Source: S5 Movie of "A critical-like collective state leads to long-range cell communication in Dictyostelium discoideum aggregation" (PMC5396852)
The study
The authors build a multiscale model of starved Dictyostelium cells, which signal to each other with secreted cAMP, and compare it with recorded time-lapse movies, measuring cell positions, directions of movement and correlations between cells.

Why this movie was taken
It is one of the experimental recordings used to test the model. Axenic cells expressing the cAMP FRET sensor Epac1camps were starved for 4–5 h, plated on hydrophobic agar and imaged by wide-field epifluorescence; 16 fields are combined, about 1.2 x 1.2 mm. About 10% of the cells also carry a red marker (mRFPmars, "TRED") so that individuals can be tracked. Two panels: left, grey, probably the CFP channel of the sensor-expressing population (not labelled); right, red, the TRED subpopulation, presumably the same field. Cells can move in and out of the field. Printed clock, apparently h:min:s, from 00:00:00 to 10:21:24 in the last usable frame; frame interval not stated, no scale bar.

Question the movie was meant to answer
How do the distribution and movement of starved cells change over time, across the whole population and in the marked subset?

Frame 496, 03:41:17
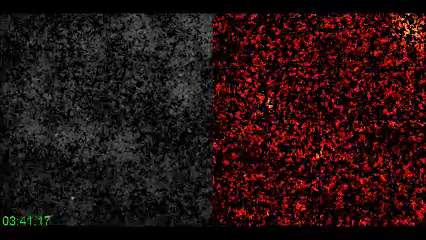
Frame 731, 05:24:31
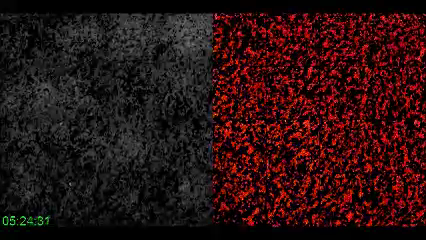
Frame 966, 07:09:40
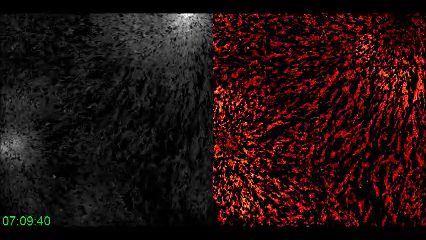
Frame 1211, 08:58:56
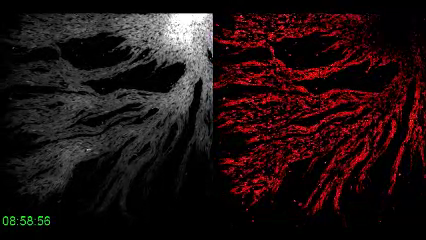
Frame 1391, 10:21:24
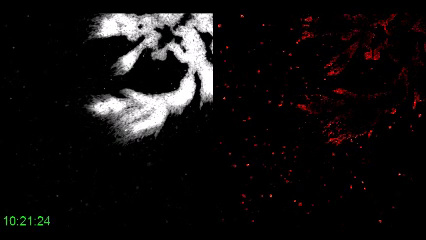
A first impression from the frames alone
Streams keep contracting for well over an hour after waves can no longer be followed. Seen: wave bands are easy to follow until about 08:00 and too faint by about 08:30, yet stream tails retreat hundreds of micrometres by 10:21. Established: in other work, collective movement in late multicellular stages can continue without cAMP oscillations, with contact-based guidance contributing. Inference: the cells may have moved from wave-paced chemotaxis to contact following or a steady gradient while still in streams. The main alternative is that the marked panel no longer shows waves because dense cells saturate or its processing suppresses them.

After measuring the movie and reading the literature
Amoeba streams keep contracting after signal waves fade
In this one recording the chemical (cAMP) waves that pace gathering amoebae become several times weaker at about 8 hours and cannot be detected after about 9.1 hours, yet the cell streams go on pulling in for more than another hour; what guides the cells then was not tested.

Starved Dictyostelium cells gather by following repeated waves of cAMP. The first reader noted that streams keep drawing in after the waves can no longer be followed. As a description this holds, in one movie. The cause remains untested, and one part must be narrowed: the waves do not stop at 08:30.

Tests that went against the stronger reading come first. Weak outward waves remain detectable to about 9.1 h: in 3 of 3 sectors at 8.4-8.75 h and 2 of 3 at 8.75-9.1 h. Image velocimetry also shows a 9 min modulation of late inward speed. It is in step across the field and locked to every fifth kept frame, so compression is suspected, but this is not settled; the authors' tracked speeds show no such pulse by eye.

What is seen is a strong weakening. Against 7.2-7.6 h, wave-related brightness variation had more than halved in 86 of 91 regions by 8.4-8.75 h, including 24 of 26 whose grey level had changed by less than 30%. Clipping fell over that time. Crowding and saturation therefore do not explain the change before 9.1 h; the dense core, and frames after about 9.5 h, cannot be judged. The fitted period shortened from 8.8 to 5.5 min.

Contraction continued. Between 9.0 and 10.0 h the left edge retreated in all 12 rows that could be followed, of 19. Occupied area fell from 0.56 at 9.0 h to 0.22 at 10.25 h. After 9.1 h no whole-field wave was detected, but waves under about 2% would be missed.

The source paper plots both halves without joining them in the passages read. S8A shows FRET oscillations nearly absent by 480 min. S11A shows a second speed rise near 545 min. S11B compares the signals only to 450 min. S12 shows correlated movement persisting to about 545 min. Tracked-cell numbers change late (S10), so the speed rise needs care. Two simulations keep firing throughout.

The nearest opened paper is Ford 2023, where faster waves make movement continuous because cells no longer relax between waves. That account fits best: fast, weak waves with memory. Hashimura 2019 reported migration without oscillations, but in slugs. Singer 2019 still detected waves in streams. What is left as new is the strong weakening in open, contracting streams.

Contact following and a steady gradient are inferences. The deposited FRET and speed data beyond 450 min, and blocking cAMP production after 8.5 h, would decide.

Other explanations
1) Fast weak waves still guide cells. For: shorter period; outward waves to ~9.1 h; Ford 2023 shows that with period under 4.5 min cell motion stops relaxing between waves. Against: phases disagree between sectors after 8.4 h; no whole-field detection after 9.1 h. ~0.5.
2) Display artefact. For: the dense core is dark in red and right-panel brightness drops at all grey levels after ~9.5 h, so nothing can be said there. Against: 24 of 26 density-matched regions weaken by more than half with clipping falling. ~0.08 before 9.1 h; open afterwards, when only 9 matched regions remain.
3) Sensor loss or bleaching. Against: amplitude grew for five hours, then fell within about one; photobleaching correction is stated. Saturation of the sensor by a changed cAMP level not excluded. ~0.1.
4) Undersampling. Periods under 3.6 min alias, but regional SD would remain high; it does not. ~0.04.
5) Contact following or steady gradient. No direct evidence either way. ~0.2 and ~0.2.
6) Passive retraction of adherent streams. Cells were not resolved individually here. ~0.1.
Rivals 1, 5 and 6 can act together.

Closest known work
Nearest: PMC10027319 (passages read), Ford 2023. Same: wave period shortens and pulsed motion becomes continuous, wave-front speed peaking ~7 µm/min. Differs: waves stay visible.
PMC6345914 (passages read), Hashimura 2019. Same: cAMP oscillations vanish while collective migration continues. Differs: at slug formation; waves were still present in streams.
PMC6478855 (passages read), Singer 2019. Opposite for streams: FRET waves persist in streams, mounds and slugs, with a highly sensitive sensor; a reason to suspect weak waves here.
Not opened, abstract only: PMC7213982 (contact following), PMC9300675 (calcium waves lost at slug onset). Gregor 2010 and Fujimori 2019 were unavailable.
Left as new: strong weakening in flat, open, still contracting streams, with inflow outlasting detection by over an hour, in one movie.

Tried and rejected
'Waves gone by 8.3 h' (my first draft): rejected, since weak outward waves persist to ~9.1 h. 'Unpulsed late movement': dropped as unresolved, because PIV shows a ~9 min modulation that may be a codec artefact. The static 11-14 h frames showed no significant 9 min rhythm in sharpness or frame difference, which does not support the keyframe explanation, though little moves there. The shuffled-radius null was too lenient and was replaced by frame shuffling. 5 of 91 regions, and 2 of 26 density-matched ones, did not halve at 8.4-8.75 h. Sites that went against the speed rise: 21 of 140 vs the dip, 26 of 140 vs the wave period. PIV reads ~1-2 µm/min against 3-5 µm/min in S11A, so absolute speeds are not used. Script errors: a check stopped before injection (rerun); a check stopped at its last control, ring correlations at 10.6-11.9 h, not rerun.

